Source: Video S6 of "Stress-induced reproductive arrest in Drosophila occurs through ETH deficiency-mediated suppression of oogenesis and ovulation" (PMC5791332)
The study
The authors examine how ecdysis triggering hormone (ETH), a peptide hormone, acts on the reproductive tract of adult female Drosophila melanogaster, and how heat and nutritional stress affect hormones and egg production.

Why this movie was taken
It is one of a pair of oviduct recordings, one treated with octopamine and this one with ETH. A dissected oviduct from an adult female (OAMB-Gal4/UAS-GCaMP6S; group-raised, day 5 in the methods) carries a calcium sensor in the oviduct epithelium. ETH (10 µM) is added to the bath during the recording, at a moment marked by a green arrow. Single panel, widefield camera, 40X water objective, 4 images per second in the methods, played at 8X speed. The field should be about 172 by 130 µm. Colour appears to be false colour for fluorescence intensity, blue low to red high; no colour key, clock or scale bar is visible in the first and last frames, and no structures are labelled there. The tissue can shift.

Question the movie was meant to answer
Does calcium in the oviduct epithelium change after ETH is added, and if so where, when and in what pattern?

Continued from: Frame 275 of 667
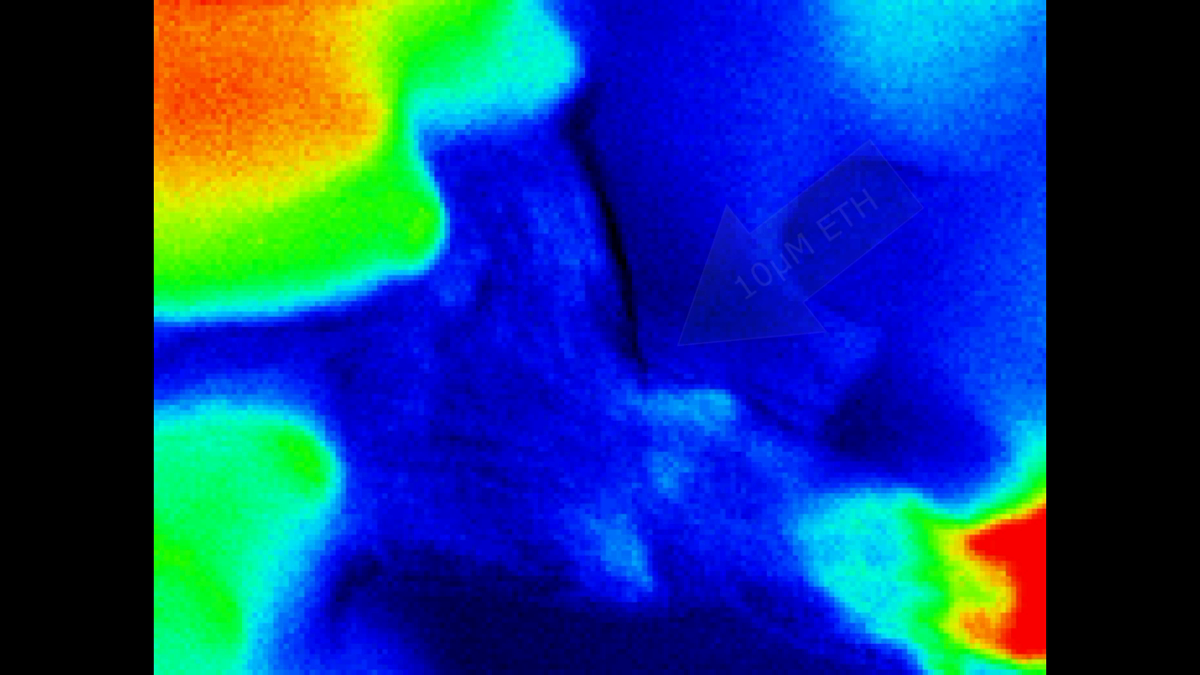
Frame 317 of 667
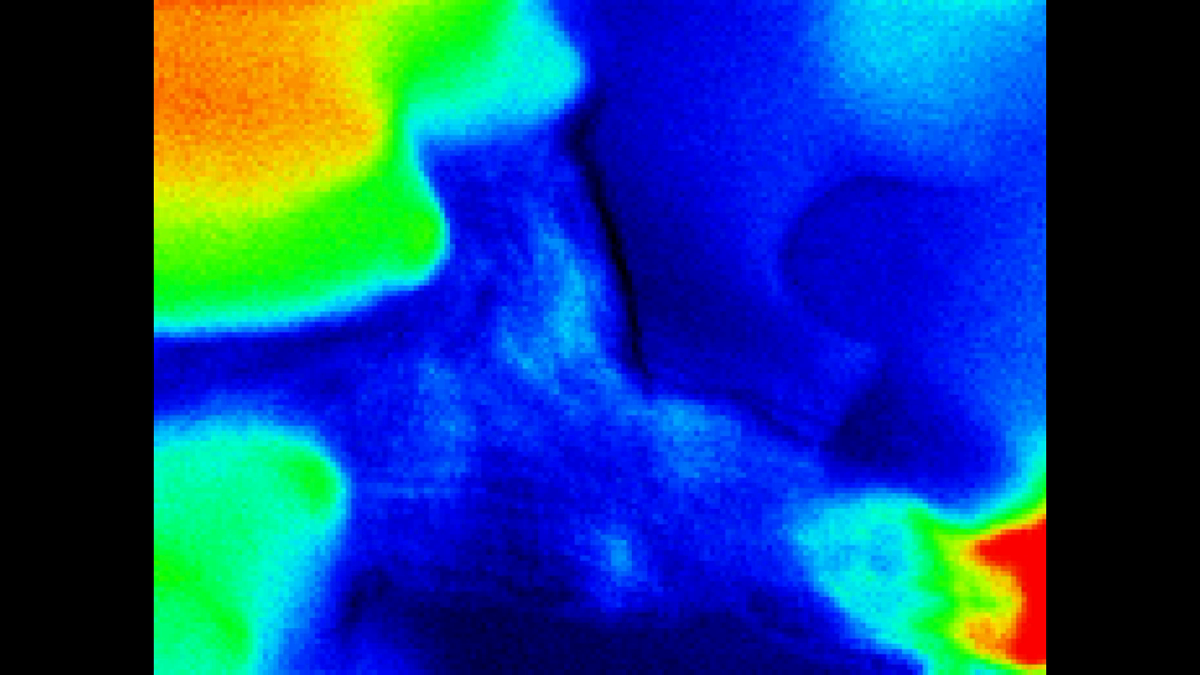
The oviduct epithelium begins recruiting larger groups of cells, the best candidate so far for an emerging ETH response, though it is still modest and patchy. First, the activity near the opposite margin repeats its baseline path outward: the GCaMP spot moves to the tissue edge, peaks there and fades. A site about 10 µm inward then fires again. Such refiring suggests that the cells reload their stores and release calcium again.

Over the last 3 s or so, if each movie frame is one camera image, the arm beside the cleft brightens as a band tens of micrometres long that nearly joins the persistently raised cells at the cleft's inner end. A small focus there flares and is gone within a few seconds. A broad patch then lights up in the formerly quiet tissue facing the other arm.

IP3-driven release, spread partly through gap junctions, could recruit these neighbours. The roughly 2 µm tissue shift cannot explain the new patches, but chance overlap of spontaneous bursts remains possible until the activity grows or persists.

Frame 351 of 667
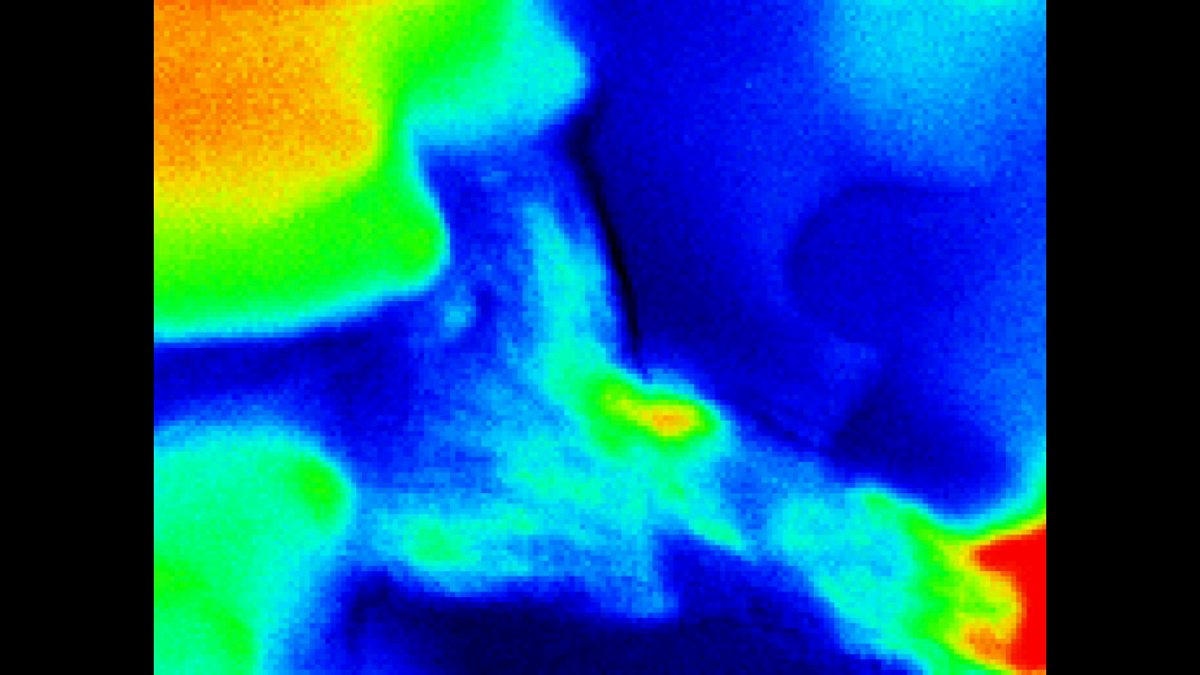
The oviduct epithelium now mounts a coordinated calcium rise, the first activity since the ETH arrow that clearly outgrows the baseline bursts. The band in the arm beside the cleft strengthens first, then its GCaMP peak travels about 30 µm around the cleft's inner end in roughly 7 s, if each movie frame is one camera image, and becomes brighter than any earlier burst here. Cells behind the peak stay raised.

The central junction joins more slowly, as streaks that widen and merge. A separate patch beside the smaller of the two masses on the far side of the junction brightens before the tissue between fills in, so several groups probably start independently while IP3 or calcium passing through gap junctions recruits neighbours. The masses and cleft barely change, arguing against altered illumination or drift, and the growth makes chance overlap of bursts unlikely.

The delay after the arrow fits ETH diffusing in and driving Gq-linked store release, but octopamine from nerve endings could still be the intermediary.

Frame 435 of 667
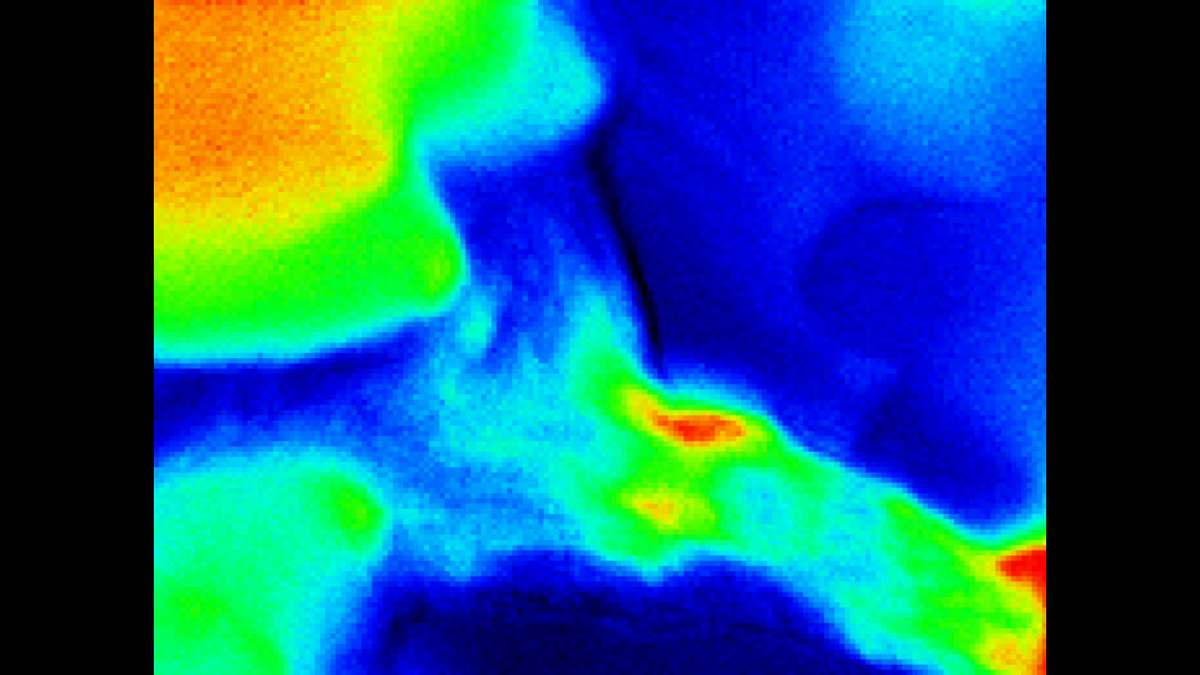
The oviduct epithelium reaches its strongest response so far, then splits into a sustained site and a region that peaks and partly recovers. GCaMP in the central junction climbs for about 6 s, if each movie frame is one camera image, joining the cleft site to the opposite margin. The centre then falls over roughly 6 s to a moderate plateau, while cells at the cleft's inner end stay near their peak throughout. Those cells may have more receptor or stronger calcium entry replacing what the stores lose.

The duct leading toward the intense mass fills into a continuous raised band. Its near part peaks together with the centre and also slips back partly. Tissue between the other two masses dims late. A new focus near the margin, about 10 µm from the earlier central peak, then strengthens, suggesting renewed IP3-driven release on a raised background.

The masses and cleft shift together by about 3-7 µm, including the mass at the duct's end, so most of this is shared drift. The raised zone draws in from the free margin late, partly because marginal cells dim and perhaps through muscle shortening. This follows the calcium peak, so it cannot explain the rise.

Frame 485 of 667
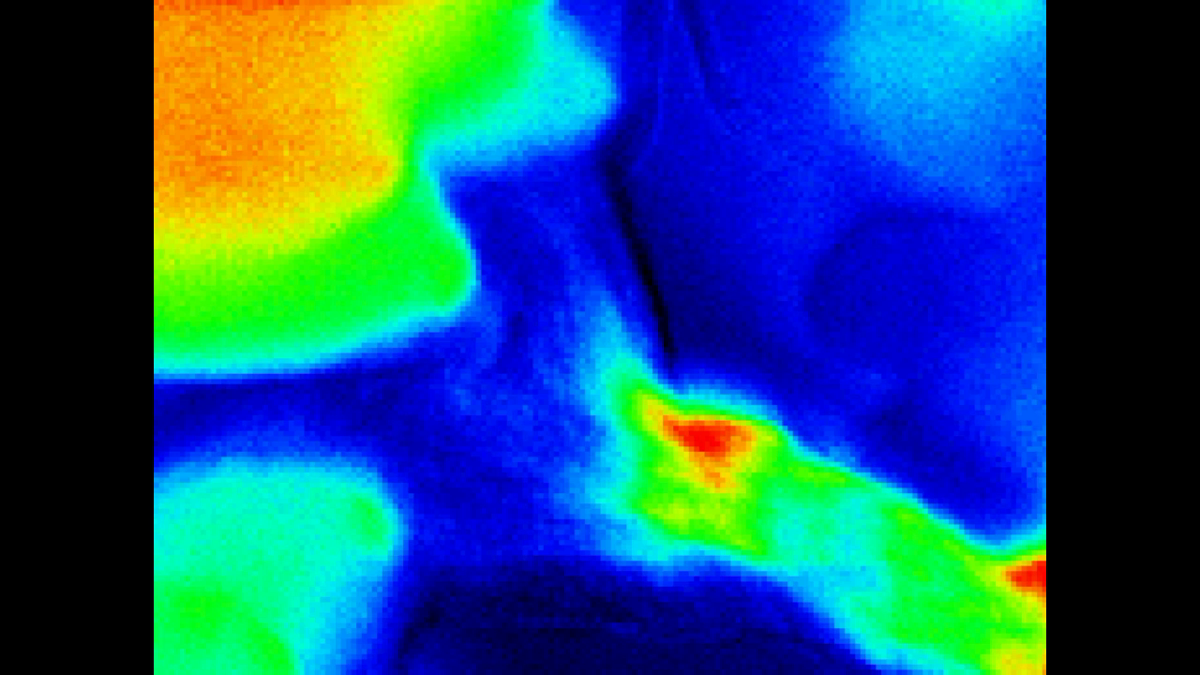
The oviduct epithelium divides more sharply into cells that recover and cells that hold high calcium. In the tissue between the two masses on the far side of the junction, GCaMP falls to near baseline over about 6 s, if each movie frame is one camera image. Tissue nearest the smaller mass dims first, while a patch beside the larger one lingers. Pumps are probably outpacing release there, through store depletion, receptor desensitization or weaker ETH input.

The cleft site instead stays near its peak and extends about 10 µm toward the opposite margin. The new focus there weakens early but stays raised, and the duct leading away remains high, strengthening near the junction. So long a plateau probably needs continued IP3 production with repeated release or calcium entry.

The masses and cleft shift together by about 3 µm, too little to cause this split. The division could reflect different receptor levels or gap-junction coupling, which this movie cannot distinguish.

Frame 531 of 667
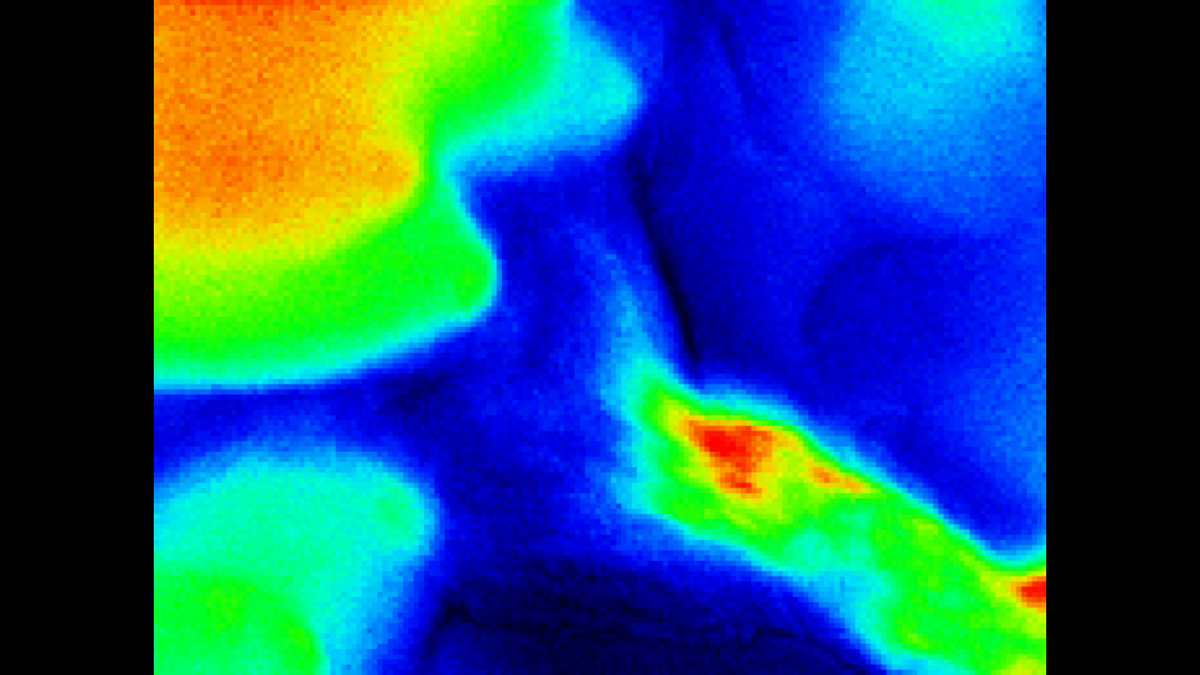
The oviduct epithelium now concentrates its calcium response in the junction and the duct leading away, while the tissue between the two masses completes its recovery. The patch that lingered beside the larger mass fades to near baseline, and the focus by the opposite margin weakens further. Cells at the cleft's inner end hold peak GCaMP for another 11 s or so, if each movie frame is one camera image. About 20 µm along the duct, a streak on the cleft side strengthens gradually, while a dimmer gap partly fills in. This slow recruitment down the duct probably reflects continuing IP3 production, with gap-junction spread or separate local release.

The masses and cleft move about 4-6 µm toward the duct, while the tissue across the cleft and the mass at the duct's end follow by about 3 µm. Most of this is therefore shared drift, leaving only 1-3 µm of possible shortening by muscle pull. Compression that small could brighten the streak slightly, but would not readily explain nearby cells dimming.

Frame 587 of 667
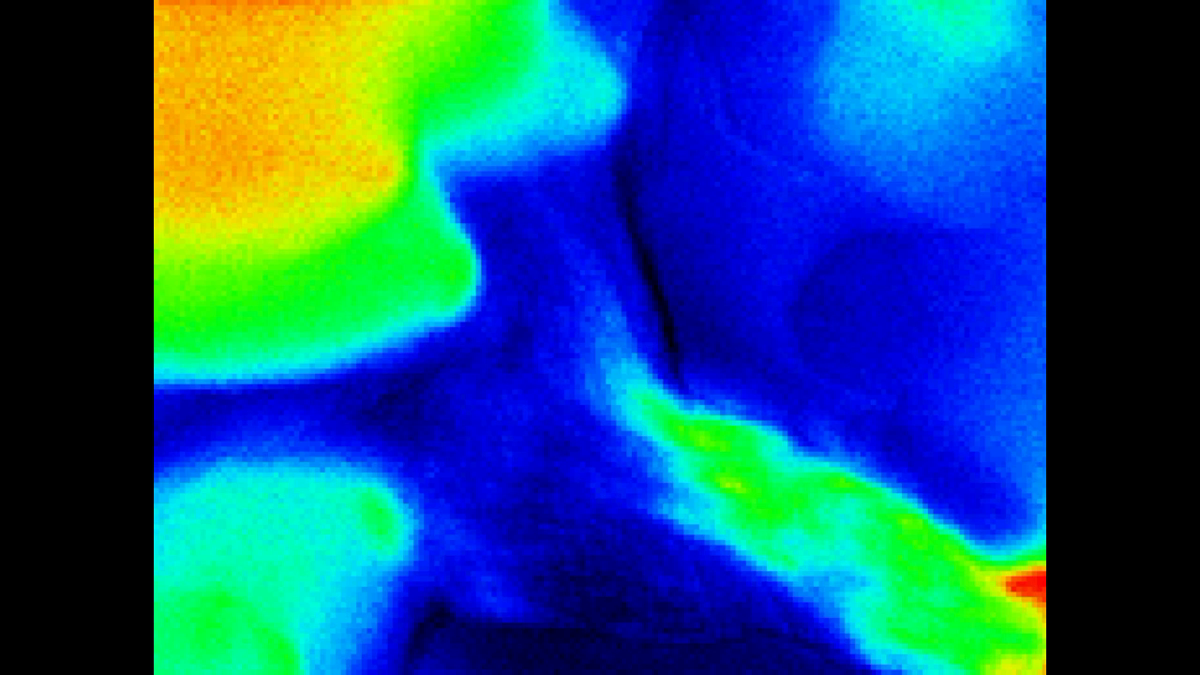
The oviduct epithelium now loses its longest-held calcium plateau: cells at the cleft's inner end finally recover, and the near duct begins to fall with them, though it remains well raised. GCaMP falls first by the opposite margin and along the arm beside the cleft. The central peak then shrinks and declines over about 10 s, if each movie frame is one camera image, to roughly the duct's level. Such a slow fall suggests that IP3 production or calcium entry is waning and pumps are gradually gaining, probably as receptors desensitize or stores run down, rather than an abrupt shut-off.

The streak about 20 µm down the duct starts to decline at nearly the same moment and loses a large part of its rise. A shared loss of drive is therefore more likely than separate shut-offs at each site. The stretch next to the intense mass changes least, but it was already bright before ETH. A spot at the tip of the smaller mass and a faint patch of tissue beside it brighten late, possibly a small local release, although refocusing could contribute.

The masses, cleft and tissue across it shift together by about 3-4 µm, so drift fits this time. The larger mass dims slightly, perhaps from bleaching, but far less than the cleft site.

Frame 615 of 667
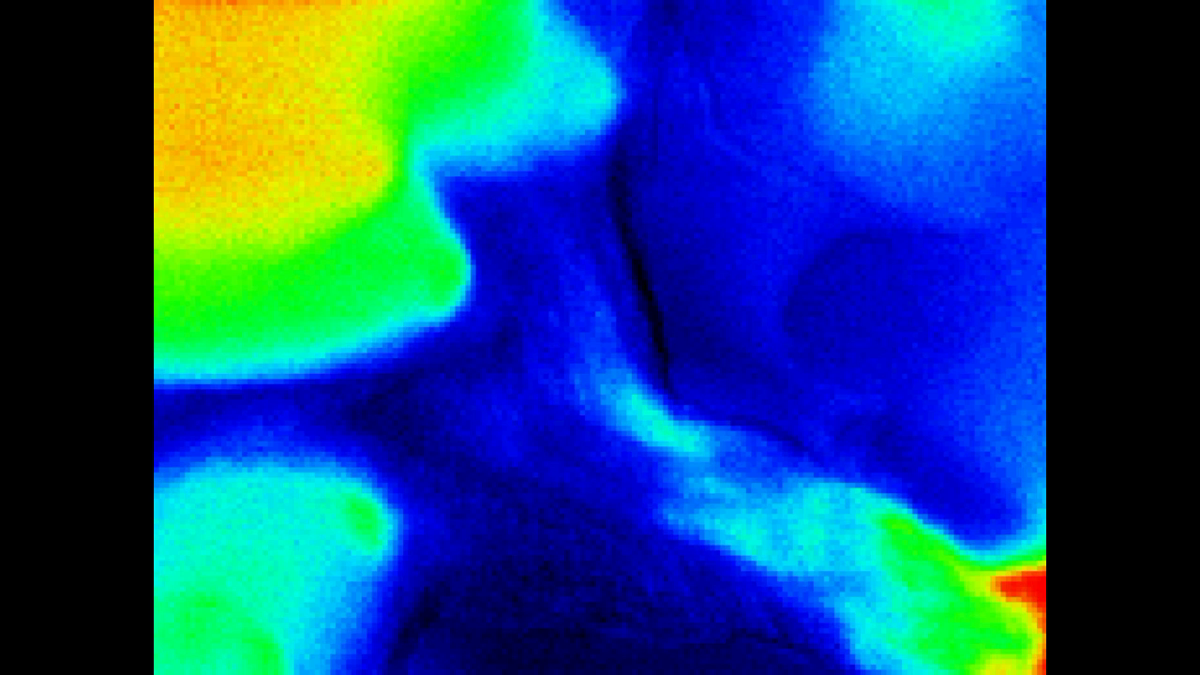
The oviduct epithelium continues its recovery, which now reaches from the cleft into the near part of the duct. GCaMP falls steadily over about 7 s, if each movie frame is one camera image. The formerly strongest tissue just past the cleft's inner end drops below its neighbours, leaving a dim gap of roughly 10 µm between a moderately raised strip along the cleft and the duct. The streak farthest down, on the cleft side beside the intense mass, fades least. That stretch was already bright before ETH, so much of what remains there is probably fixed tissue brightness or scattered light rather than lasting response.

This patchy decline suggests that groups of cells clear calcium at somewhat different rates as IP3 production or calcium entry wanes. The cleft site and the near duct began falling together, and the duct now simply lags by a few seconds. The masses and cleft shift together by only about 2-3 µm, and the larger mass hardly dims, so neither drift nor bleaching explains the gap.

Faint patches beside the smaller mass flicker and fade, like weak local release. The spot at its tip persists, making refocusing or a fixed feature more likely there.

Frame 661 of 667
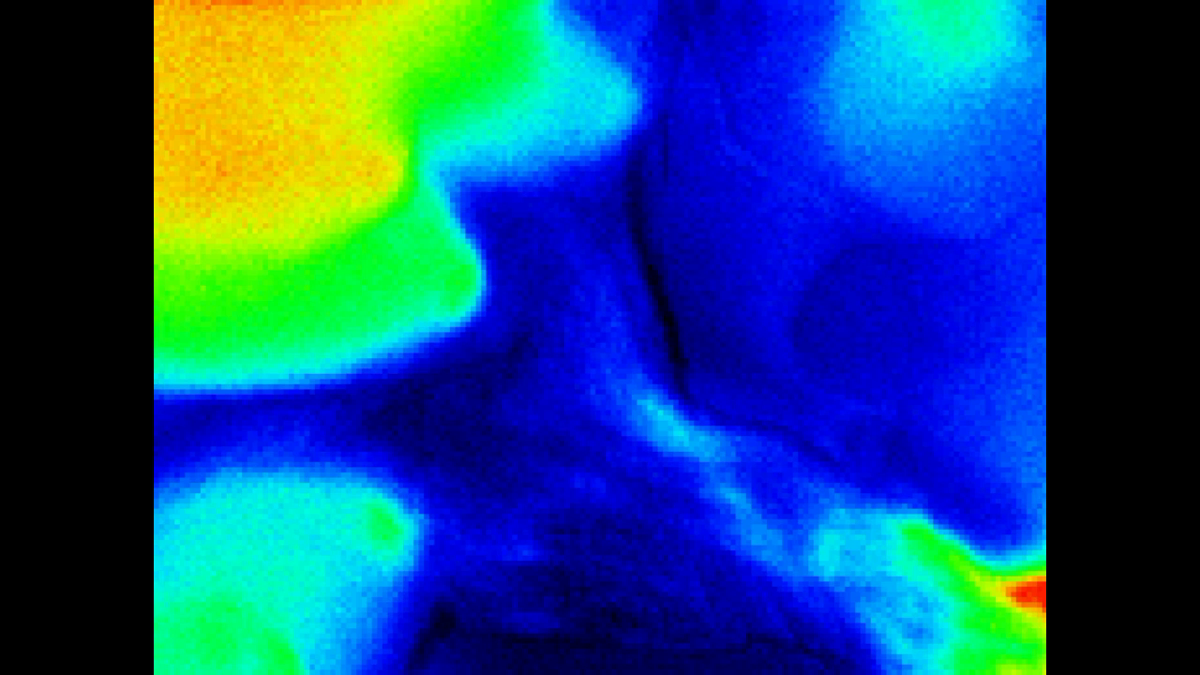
The oviduct epithelium keeps clearing calcium, and the recovery now moves well into the duct, leaving only remnants of the response to ETH. Over about 11 s, if each movie frame is one camera image, the dim gap past the cleft widens down the duct. A thin strand along the free margin stays raised longest there, then weakens too. The strip at the cleft dims slowly, and the duct's interior loses GCaMP signal. The near duct began falling with the cleft site but finishes later, probably because pumps take longer there to outpace waning IP3-driven release. The bright cleft-side streak beside the intense mass persists, but that stretch was nearly as bright before ETH.

Small flickers are returning in the recovered tissue. In the quiet junction one small site lights faintly twice about 4 s apart, and the upper arm beside the cleft does the same about 3 s apart. Weak streaks appear near the smaller mass at the end. They are dimmer than most earlier bursts but resemble the weaker baseline ones, so scattered release is probably resuming, although the late streaks coincide with movement. The masses and cleft shift together by about 3-5 µm, but the masses keep their brightness, so neither bleaching nor drift readily explains the duct's decline. Whether ETH acted directly or through octopamine remains unresolved.

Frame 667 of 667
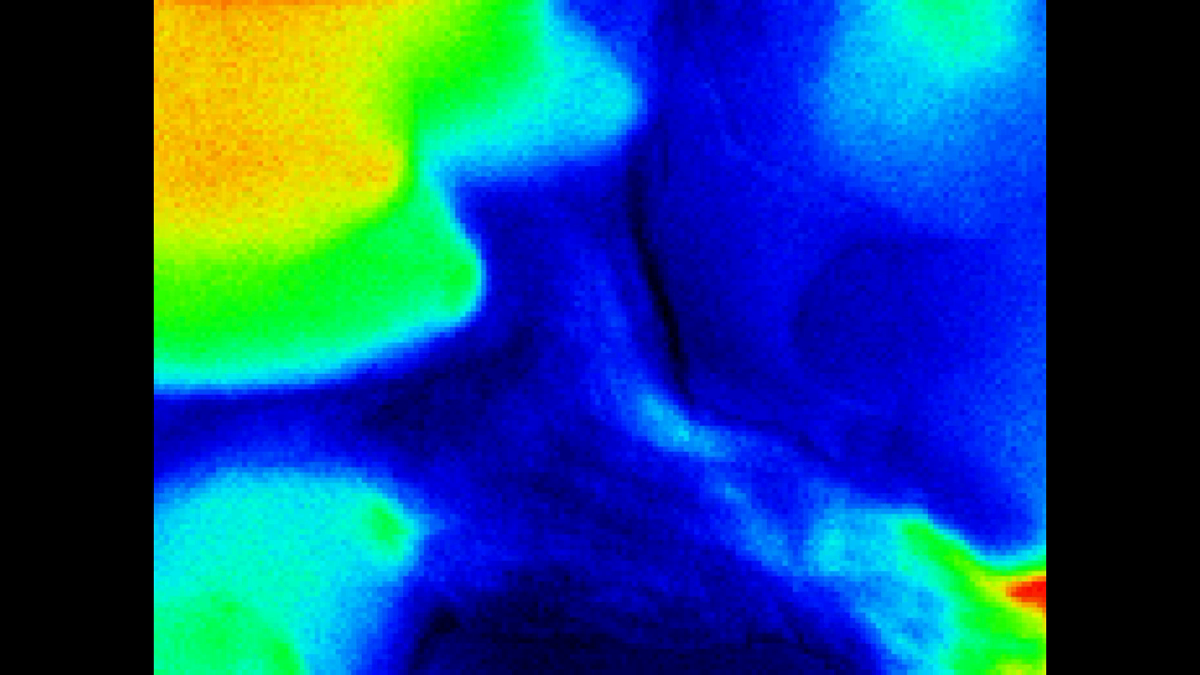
The oviduct epithelium ends close to resting calcium, with little further change over these last 1.5 s or so, if each movie frame is one camera image. The strip at the cleft is the clearest remnant of the response, and its GCaMP dims slightly, consistent with pumps still clearing calcium. The bright stretch of duct beside the intense mass was bright before ETH too, so it should not be counted as lasting response.

The weak streaks beside the smaller mass shift and blur away as the mass's tip is drawn into a point toward the junction. The masses and cleft hardly move, so this is local deformation or refocusing, perhaps from a small muscle twitch. Those streaks therefore look less like returning calcium release than I suggested. A faint flicker in the upper arm beside the cleft, away from that deformation, fits weak spontaneous release better.

Overall, this preparation shows a delayed, regional calcium rise after ETH that outgrew baseline bursts and then mostly recovered. Without a vehicle control or a block of ETH receptors or octopamine here, the movie cannot show which signal drove it.

